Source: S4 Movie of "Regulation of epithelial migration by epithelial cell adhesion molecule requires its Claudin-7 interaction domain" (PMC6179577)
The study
The authors change the level of EpCAM, a cell-surface glycoprotein, in MDCK type II dog kidney epithelial cells, or express mutant forms of it, and examine cell shape, signalling and migration of cell sheets.

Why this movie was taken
It is part of the gap-closure assay comparing parental MDCK cells with MhE33, a clonal MDCK line that also expresses untagged human EpCAM (overexpression). Cells were plated at confluent density in culture inserts; after 24 h the walls were removed, leaving a cell-free gap nominally 500 µm wide with a sheet on each side. Phase contrast, 10x objective, no fluorescent marker. The two lines probably face each other across the gap, but which side is which is not labelled or stated. One image every 10 min, 105 frames (about 17 h if none are skipped); the first image was taken about 30 min after wall removal and is called 0 h. No printed clock or scale bar.

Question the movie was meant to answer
How do the sheet edges move over time, and does this differ between parental and EpCAM-overexpressing cells?

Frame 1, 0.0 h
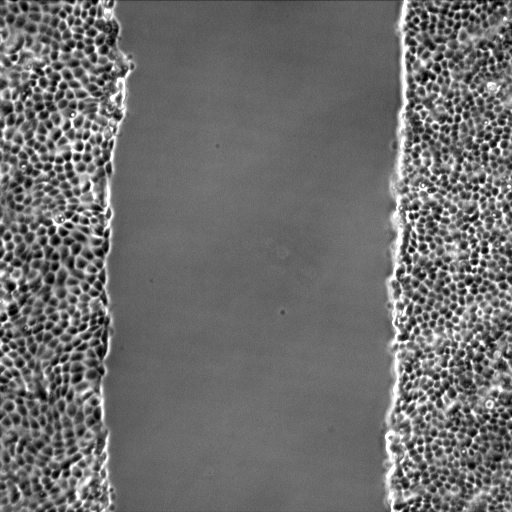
Two confluent MDCK kidney epithelial sheets face a cell-free strip, about 30 minutes after the walls that confined them were removed. In such sheets, E-cadherin junctions couple neighbouring cells and their actomyosin, and tight junctions seal the layer. Losing the barrier gives the border cells free space. In MDCK and other epithelia, they then spread Rac- and Arp2/3-driven lamellipodia onto the substrate, some becoming leaders, while rows behind crawl and are pulled along through their junctions. EpCAM sits at cell-cell contacts and, in other work, has been linked to myosin contractility and claudin stability, so extra EpCAM could alter how edge cells protrude or how the sheet moves as a unit. The experiment compares the two advances.

Migration has barely begun: both margins still run nearly straight, as the insert moulded them, and no leader fingers project. The bright phase halo suggests edges that are still thick, though short, thin bulges along the denser sheet's margin are probably early lamellipodia. The sheets already differ: one has small, rounded, tightly packed cells, the other larger, often elongated cells. This may reflect line, seeding density or prior spreading; it does not identify the EpCAM-overexpressing side, and density alone could affect migration.

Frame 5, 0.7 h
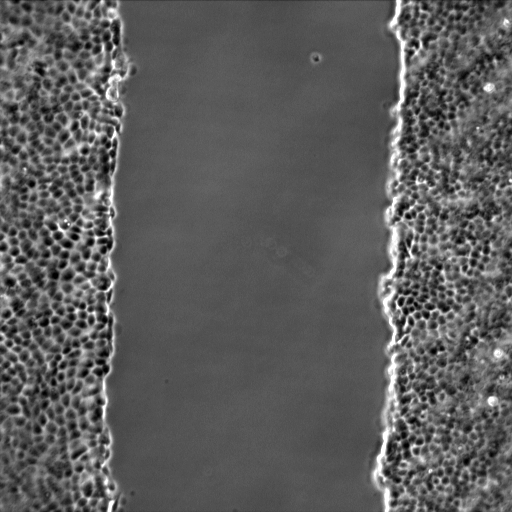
Both sheets have begun to move as whole layers: cells many rows behind each border already flow toward the gap at roughly 7-17 µm/h, about as fast as the borders themselves (about 9 µm/h for the larger cells, 13 µm/h for the denser sheet). Each margin has gained only about half a cell diameter in 40 minutes. Because the rear rows move so soon, they are probably crawling or relaxing from crowding, not waiting to be pulled.

The denser sheet's border is becoming more uneven. Small groups of its edge cells push out into low, rounded lobes while stretches between them lag, giving a scalloped front instead of the straight insert-moulded line. Local protrusion, probably Rac- and Arp2/3-driven, seems to be outpacing the junctional tension that would keep the border smooth. The opposite margin advances more evenly, apart from the ragged, piled-up cells left near one end.

No long leader fingers or broad, flat lamellipodia have formed, and the edges remain thick and bright. The fading cell outlines deeper in the sheets are probably focus drift, not lost junctions. The difference in edge shape is too small and early to attribute to EpCAM.

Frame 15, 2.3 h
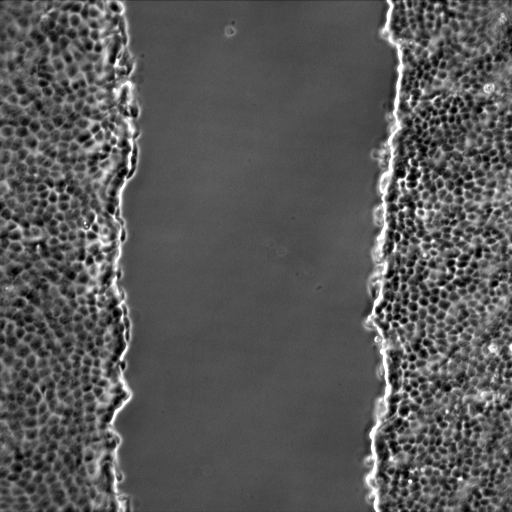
Both sheets keep flowing forward as layers, each border by about one cell diameter in 1.6 h (11-13 µm/h), and neither has a clear lead. Rows well behind the borders move at about 5-15 µm/h in the denser sheet and 13-20 µm/h in the other, so bulk flow matches or exceeds the edge in much of the layer. The edge is not simply towing the sheet; rear cells probably crawl, or expand from a crowded state, and press up behind it.

Edge cells are changing how they engage the substrate: along the denser sheet, several of the low lobes have become thin, translucent flaps ahead of the bright, thick border, as expected for lamellipodia. The cell bodies behind them stay small and tightly packed.

Each border has also gained a small pointed salient by about 1.8 h, and it persists. Straight or concave margins flank these points, suggesting that a few forward-pulling cells are stretching a border held under actomyosin tension. They could become leaders, but no finger of followers trails them yet. The opposite sheet, earlier the more even one, now undulates too, weakening any simple contrast in edge shape. Cell outlines have returned in the denser sheet, supporting focus drift rather than junction loss.

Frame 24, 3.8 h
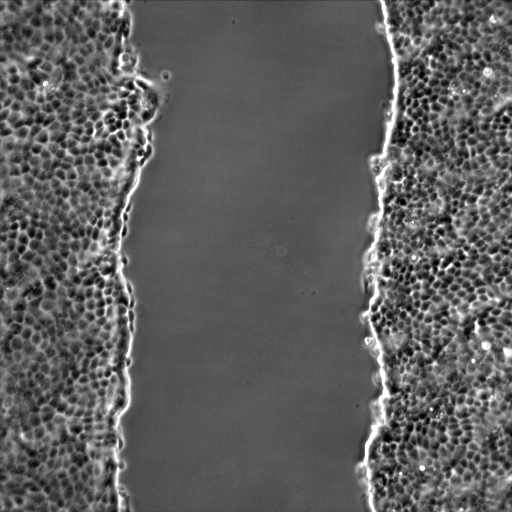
Both sheets still flow toward the gap, but most of their borders have stopped keeping up, so cells must be crowding in behind the margins. Interior rows move at roughly 9-16 µm/h in both layers. The denser border advances at only about 5 µm/h, less than a cell diameter over most of its length; some stretches have smoothed into taut arcs while small lamellipodia persist elsewhere. Border tension or poor traction at the front could cause this mismatch.

The sheet of larger cells advances mainly at one site. Where its border was ragged and piled up, an edge cell has spread from about 3.3 h into a broad, flattened shape with a thin, translucent fringe, probably a Rac-driven lamellipodium. A compact group of cells behind it has moved forward too, so the bulge gains two to two and a half cell diameters. The smooth, concave border beside it suggests that junctions and a contractile actomyosin margin are transmitting and resisting this pull. Relief of local crowding could also contribute.

Elsewhere that border barely advances, and its earlier pointed salient has been absorbed into a blunt edge, so it did not found a finger. A single bulge from irregular cells cannot be assigned to EpCAM.

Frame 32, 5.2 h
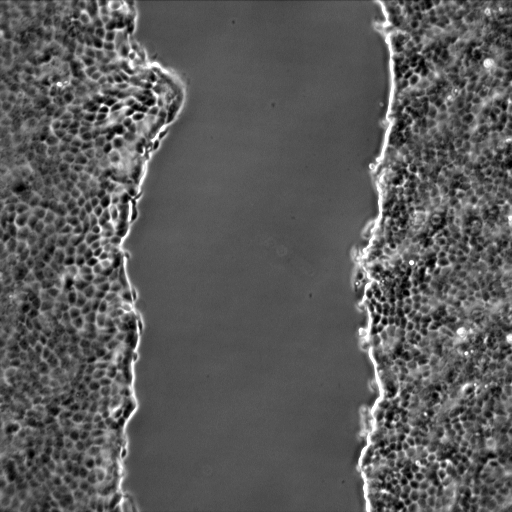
The early flow of both sheets dies away, leaving the bulge in the sheet of larger cells as the one strong advance. In each layer the slowing starts near the margin at about 3.5-3.7 h and reaches rows more than 100 µm deeper within about an hour, like the velocity waves that travel backward from the front in other MDCK sheets (PMC5990758). Crowding behind the borders could be what brakes it.

The bulge moves steadily, its tip gaining one and a half to two cell diameters in 1.3 h while its base widens into a wedge. Several rows fill it, many elongated and streaming obliquely toward the tip, so followers are probably being pulled through cadherin junctions while also crawling. A thin, translucent fringe caps the tip, consistent with Rac-driven lamellipodia. No single flattened cell stands out there now; a broad front shares the lead.

Most of this sheet's remaining border advanced by a cell diameter or less, and rows behind its lower half hardly move. The denser sheet gained less than one cell diameter, and its smooth upper arc barely moved. Its thin lamellipodia persist along the middle and lower border, yet small, crowded cells remain right behind them. EpCAM's contribution remains unresolved.

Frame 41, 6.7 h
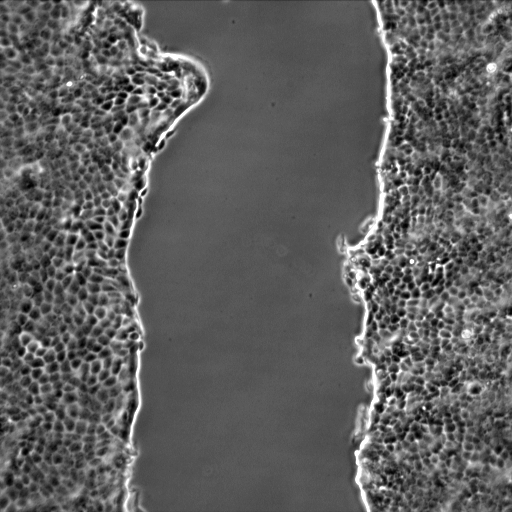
The bulge in the sheet of larger cells keeps moving as one cohesive group: its tip gains about two more cell diameters in 1.5 h, with no obvious pause. Its flanks have steepened into a blunt, multi-row finger, and many cells inside still elongate toward the tip. Flow in this sheet is now mainly behind the finger, while rows along the lower border are nearly still, so the finger draws on a local stream and not on the whole layer. The thin fringe has narrowed to a smooth rim; small protrusions hidden beneath follower cells, known from other MDCK work, may help drive it. Beside the finger, the ragged border has become a long, smooth concave arc with stretched cells behind it, probably an actomyosin-tensioned edge loaded by the finger's pull.

The denser sheet now has a local salient too. At its middle, where translucent flaps persisted, the edge gains roughly one to two cell diameters. Only the outermost cells go with it: a bright body a few rows back stays put, and the rows behind stand still or slip slightly away from the gap. The salient is therefore edge spreading without sheet flow. The neighbouring upper arc barely advances. With local outgrowth on both sides, finger formation alone cannot identify the EpCAM-overexpressing line.

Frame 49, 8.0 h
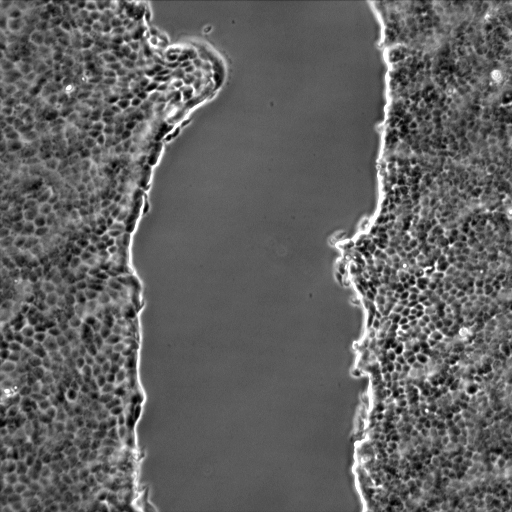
The finger in the sheet of larger cells keeps advancing as a coherent group, its tip gaining about one and a half cell diameters in 1.3 h, so its earlier pace is roughly sustained or slightly slower. A broader translucent fringe again caps the tip, suggesting that its front cells have re-extended lamellipodia. The tip also veers along the gap, toward the side where this fringe is widest, so probably protrusion is steering it.

The finger's flanks are moving too: the adjoining concave border gains about half to one cell diameter near the finger and less farther away. Elongated cells line that edge parallel to it, which fits a shared actomyosin cable under tension, though actin is not labelled. Pull from the finger, cable contraction and cell crawling could all contribute.

At the far end of the same border, a second, small lobe capped by a folded, translucent flap gains about one cell diameter. It is probably another lamellipodium-led site, cut off by the edge of the field.

The denser sheet's middle salient gains about one small-cell diameter behind its flap-like lamellipodia, while its upper arc stays nearly still. Advance therefore remains local on both sides.

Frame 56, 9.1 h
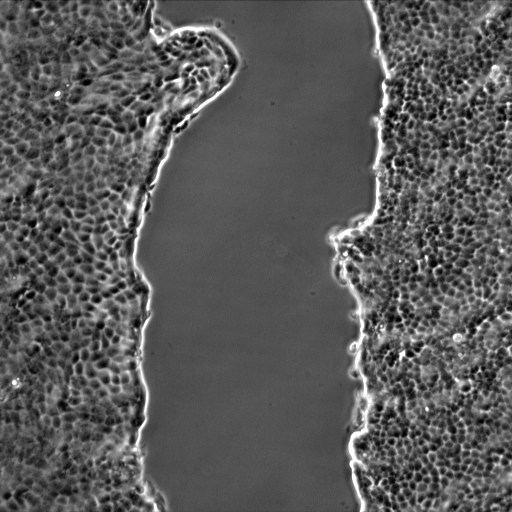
The finger and the sheet behind it now move in opposite directions. The finger's tip gains about one and a half cell diameters across the gap in 1.1 h, and its upstream flank shifts about as far along the gap, continuing the veer. Meanwhile a patch of cells well behind it slips back from the gap at about 10 µm/h, carrying a bright body with it. The cells between are drawn into long streams over many rows, as expected if tissue is stretched between an advancing front and a retreating rear and the load passes through junctions. This could be the backward phase of a velocity wave or local recoil; the retreat is confined to the upper part of this sheet.

The translucent fringe has thinned to a smooth rim, so a wide lamellipodium is not needed at every moment. The flap-capped lobe at the far end of this border gains about one more cell diameter, and the border between gains less.

In the denser sheet, the middle salient nearly stalls despite persistent flaps, while most of the rest creeps forward by up to about half a small-cell diameter. Its interior again flows gapward, at a few µm/h. Active ruffling there need not mean net traction. EpCAM's role remains unresolved.

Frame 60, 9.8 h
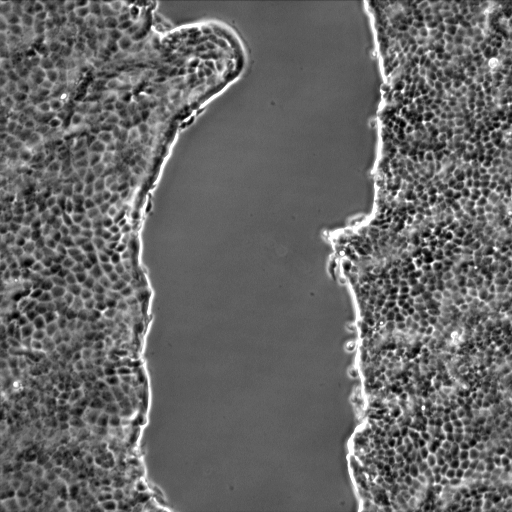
The sheet behind the finger reverses and flows toward the gap again, so the front and its followers move the same way once more. The bright body behind the finger turns with its neighbours, and cells deep in both layers now move gapward at about 5-9 µm/h. The alternation suggests an oscillating flow in the sheet, as seen in other MDCK layers.

The finger's tip gains a little over half a cell diameter in 0.7 h, slower than before but still well ahead of the concave border beside it, which gains a fifth of a cell or less. Its upstream flank continues to shift along the gap. Farther along, the border gains up to about half a cell diameter. From about 9.5 h a dark, oblique band persists among the cells well behind the finger. It lies where cells had slipped back, so it could be a fold or cells deformed by that uneven movement, but phase contrast cannot distinguish these.

In the denser sheet, the salient creeps forward again and sharpens late to a point. The border below it smooths into a tauter arc, as expected if junctional and actomyosin tension resist its pull. A bright rounded body several rows back also drifts slightly forward with the general flow.

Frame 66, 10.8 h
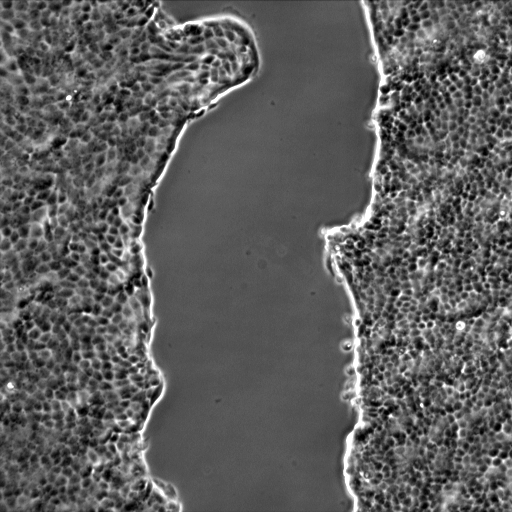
The finger in the sheet of larger cells keeps its lead: its tip advances a little over one cell diameter in 1 h, while the adjoining concave border gains roughly half that or less. Cells through the finger's base line up in converging streams toward the tip, probably followers that crawl while being pulled through their junctions. The dark oblique band farther back fades by about 10.5 h, which favours temporary deformation or changing focus over a lasting fold.

Two other sites on this border also advance. A smooth bulge on its lower half gains about one cell diameter, mainly from about 10.3 h; it has no obvious broad lamellipodium, so push or crawling from rows behind may contribute. The lobe at the far end of the field gains slightly more, and that one does carry a thin, folded flap. Smooth and lamellipodial fronts can thus advance equally well within one sheet.

The denser sheet creeps forward by half a small-cell diameter or less. One bright body inside it moves toward the gap faster than the nearby border, but another drifts slightly away. If they ride on the cells, interior flow is uneven and poorly converted into edge advance.

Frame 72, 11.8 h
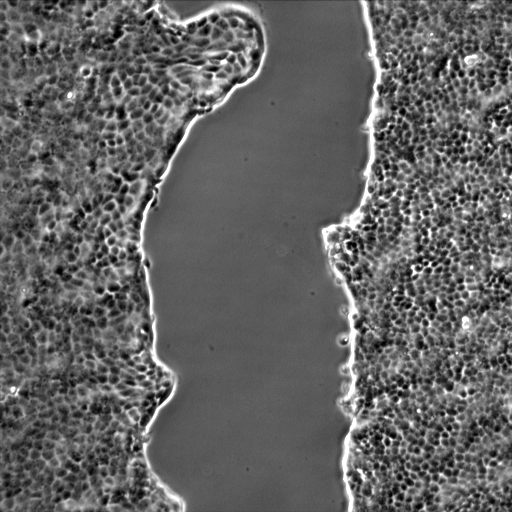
The second, lower bulge in the sheet of larger cells is now its fastest-moving site. It gains a little over one cell diameter in 1 h, fairly steadily, and sharpens into a small wedge. Cells behind it now lie partly elongated toward its tip, so followers are probably being drawn in through their junctions while also crawling. With no broad lamellipodium visible, small protrusions hidden beneath the cells remain possible.

The older finger gains only about half a cell diameter across the gap, but its upstream flank moves about one along it, so it is broadening rather than leading.

In the denser sheet, the salient's tip stalls while the upper arc, slow for much of the movie, advances by up to one small-cell diameter near its base. Perhaps neighbours are catching up as pull is shared through the border. Flaps persist on the lower border with little more gain, and bright bodies inside still drift in opposite directions, so interior flow stays uneven.

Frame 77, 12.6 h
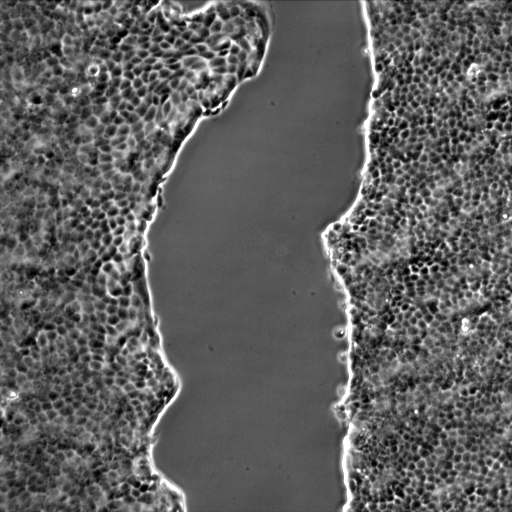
The sheet of larger cells now moves forward as a broad front rather than through one leading point. The lower bulge, which led at 11.8 h, gains less than half a cell diameter at its tip, while the border on both sides of it gains as much or slightly more, so the wedge broadens and blunts. The older finger also gains only about half a cell diameter across the gap but keeps widening along it.

Inside the finger, the long streams of stretched cells give way to more polygonal outlines, perhaps because followers have caught up and local tension has eased; changing focus could exaggerate this. Two bright bodies many rows back both drift toward the gap by roughly half a cell diameter, which suggests the interior is flowing with the border.

In the denser sheet, the salient's tip still stalls. Its neighbours above and below creep forward by about half a small-cell diameter, so its flanks are gradually filling in. Both sheets thus show sharp leads being shared out, whatever EpCAM contributes.

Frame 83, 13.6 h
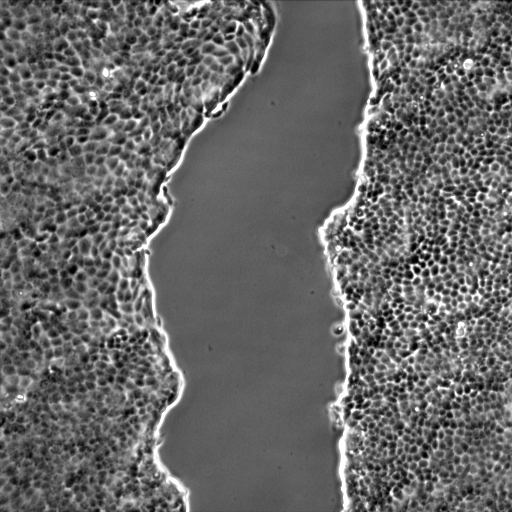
The sheet of larger cells opens a new site of advance within its long concave arc. From about 13.0 h the border beside the old finger bulges steadily and gains just over one cell diameter, while two short points of that edge lag and form kinks on either side. The smooth, taut arc I described earlier is therefore yielding locally. Crawling cells may be overcoming tension between persistent contractile points, and no broad lamellipodium is visible.

The interior now moves faster than the older fronts. Two bright bodies many rows behind the finger drift toward the gap by about one to one and a half cell diameters, while the finger's tip and the lower bulge gain half or less. If these bodies ride on the cells, followers are catching up, feeding the widening front or becoming compressed.

The denser sheet creeps forward by a quarter to half a small-cell diameter. Its salient's upper flank gains most, so that flank keeps filling in. EpCAM's role is unresolved.

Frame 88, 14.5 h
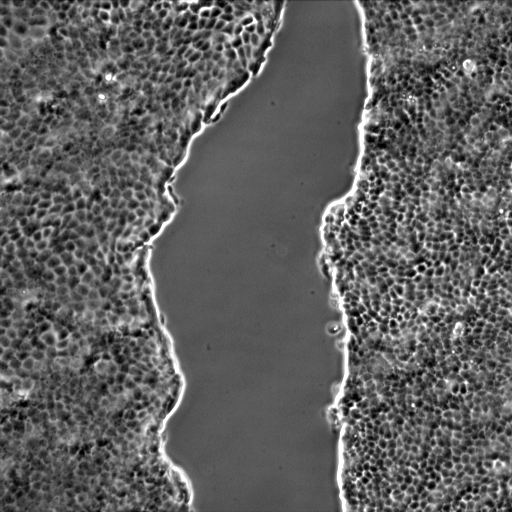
The sheet of larger cells keeps moving as a broad front, still fed by strong flow from behind. Cells many rows behind the old finger drift gapward at about 18-20 µm/h, at least as fast as before, while the border they feed gains only about half a cell diameter or less. Part of that stream runs along the slanted margin, and the rest must crowd or thicken the tissue behind it. The kinks beside the newer bulge now move nearly as far as the bulge does, so its local surge has ended. The lower bulge barely gains, while the hollow beneath it fills.

The denser sheet's salient changes shape more than it advances. Its old point blunts, holding still or slipping back very slightly, while its lower flank gains up to about one small-cell diameter. From about 14.1 h that flank carries a thin flap, probably a fresh lamellipodium. Protrusion has apparently shifted from the tip to its neighbours, where line tension is perhaps weaker, so the lead is shared sideways. The upper flank keeps filling in, more slowly. The rest of this border creeps by a quarter of a cell or so.

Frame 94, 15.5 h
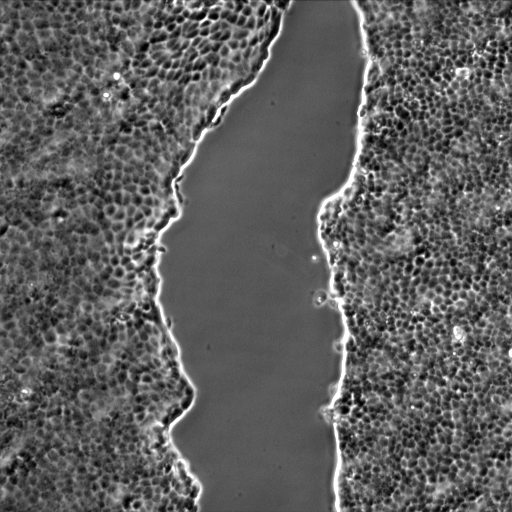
The lower bulge in the sheet of larger cells regains its lead and sharpens, so the blunting at 12.6 h was temporary. Its tip barely moves until about 14.8 h, then gains about one cell diameter while veering along the gap. Dark, elongated edge cells line its straightened lower flank, perhaps stretched by the tip's pull against a contractile margin. No broad lamellipodium shows, so traction may come from small or hidden protrusions. Rows well behind this bulge stand still or slip back by a few µm/h, so its advance probably stretches the tissue just behind it and is not pushed from the rear.

Elsewhere this border gains up to about two-thirds of a cell diameter, and the lower kink beside the newer bulge fills faster than the bulge itself advances. Behind the old finger, flow slows but remains gapward at about 9-13 µm/h, faster than the margin it feeds, which gains only about a fifth of a cell.

In the denser sheet, the salient's lower-flank flap disappears and the margin there slips back, while its upper shoulder gains over half a small-cell diameter. The sideways handover I suggested at 14.5 h therefore did not hold; that flap probably lacked firm adhesion. The lowest border creeps forward by about half a small-cell diameter.

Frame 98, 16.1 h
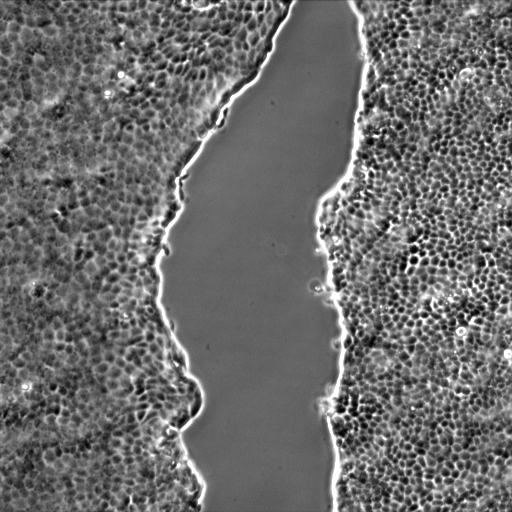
The sheet of larger cells spreads the lower bulge's lead into its surroundings again. Its tip steadily gains a little over half a cell diameter in 0.6 h, but the hollow beneath gains about one, so the pointed wedge rounds into a lobe. Contraction across the concave hollow, traction from the bulge and crawling could all help neighbours catch up. Rows far behind them still do not move gapward, so this remains a border event. The newer bulge flattens as its lower kink fills. The old finger's margin is almost still, yet cells behind it keep streaming at over 10 µm/h across and along the gap, so movement has turned partly parallel to the slanted edge.

In the denser sheet, most of the border gains about half a small-cell diameter or less, and the salient's tip is nearly still. The best advance, nearly one, comes just below the persistent lower flap. Well behind the salient, distinctive dark cells shift almost one small-cell diameter toward the gap, while a bright two-part body nearby rounds up and drifts slightly away; it probably sits loosely on the sheet. Followers move while the salient's tip stalls, perhaps compressing cells between them.

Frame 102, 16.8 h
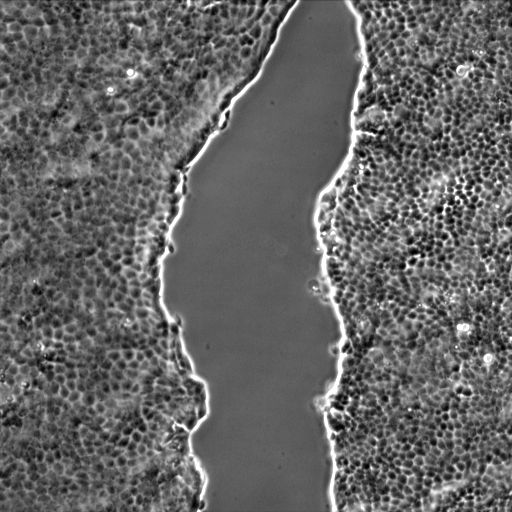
The sheet of larger cells keeps sharing the lower bulge's lead. The hollow beneath gains nearly one cell diameter in 0.7 h, while the lobe's tip gains about half, so the wedge keeps rounding. A bright strand persists at that hollow, perhaps a fold or a stretched contact where the neighbouring fronts meet. Elsewhere this border gains about half a cell diameter or less.

In the denser sheet, the salient's lower flank gains just over half a small-cell diameter, while its tip and the dark cells well behind barely move, so the compression I suggested at 16.1 h does not visibly build. By 16.6 h a cleft-like bright line runs inward from the upper arc, possibly local buckling or a contractile pinch.

Not every bright body reports sheet flow: one in this sheet travels gapward over two small-cell diameters, far faster than the cells, so it is probably a loose rounded cell. The other shows two parts again, as it did at 9.8 h and from 11.8 h. It is probably a pair of rounded cells or fragments that turn relative to each other, so the change in outline is no sign of a new division. The gap remains open, with EpCAM's effect unresolved.

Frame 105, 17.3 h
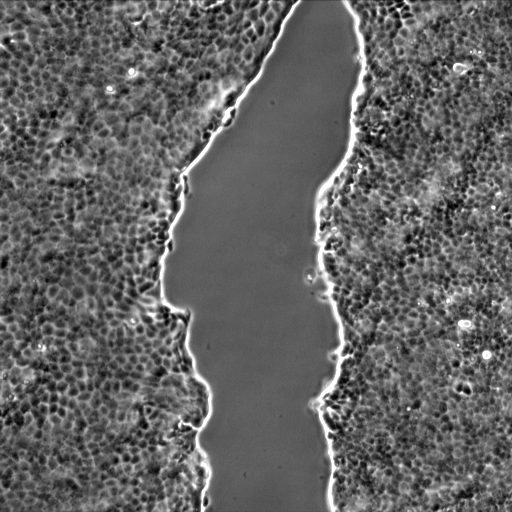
The sheet of larger cells opens one new local lead at the upper end of the lower bulge's flank. A corner of its border advances about one cell diameter, mostly by 17.1 h, while the concave edge just above it stays put, leaving a sharp step. Cells behind that step become stretched and fan toward the corner, and rows near the lower border flow gapward again, so junctions probably transmit a pull between moving and stationary stretches. Local yielding of a contractile margin could also explain the sudden advance; no broad lamellipodium shows. The old finger's margin gains little, although cells behind it still move gapward at about 12 µm/h. The hollow beneath the lobe gains about half a cell diameter, carrying its bright strand along.

In the denser sheet, the persistent lower flap sharpens to a point and gains over half a small-cell diameter; the salient's tip barely moves. The cleft-like line at the upper arc fades, so it was transient.

The sequence ends with the gap open. The larger-celled sheet made the biggest local advances, but unmarked lines and unequal density leave EpCAM's contribution unresolved.

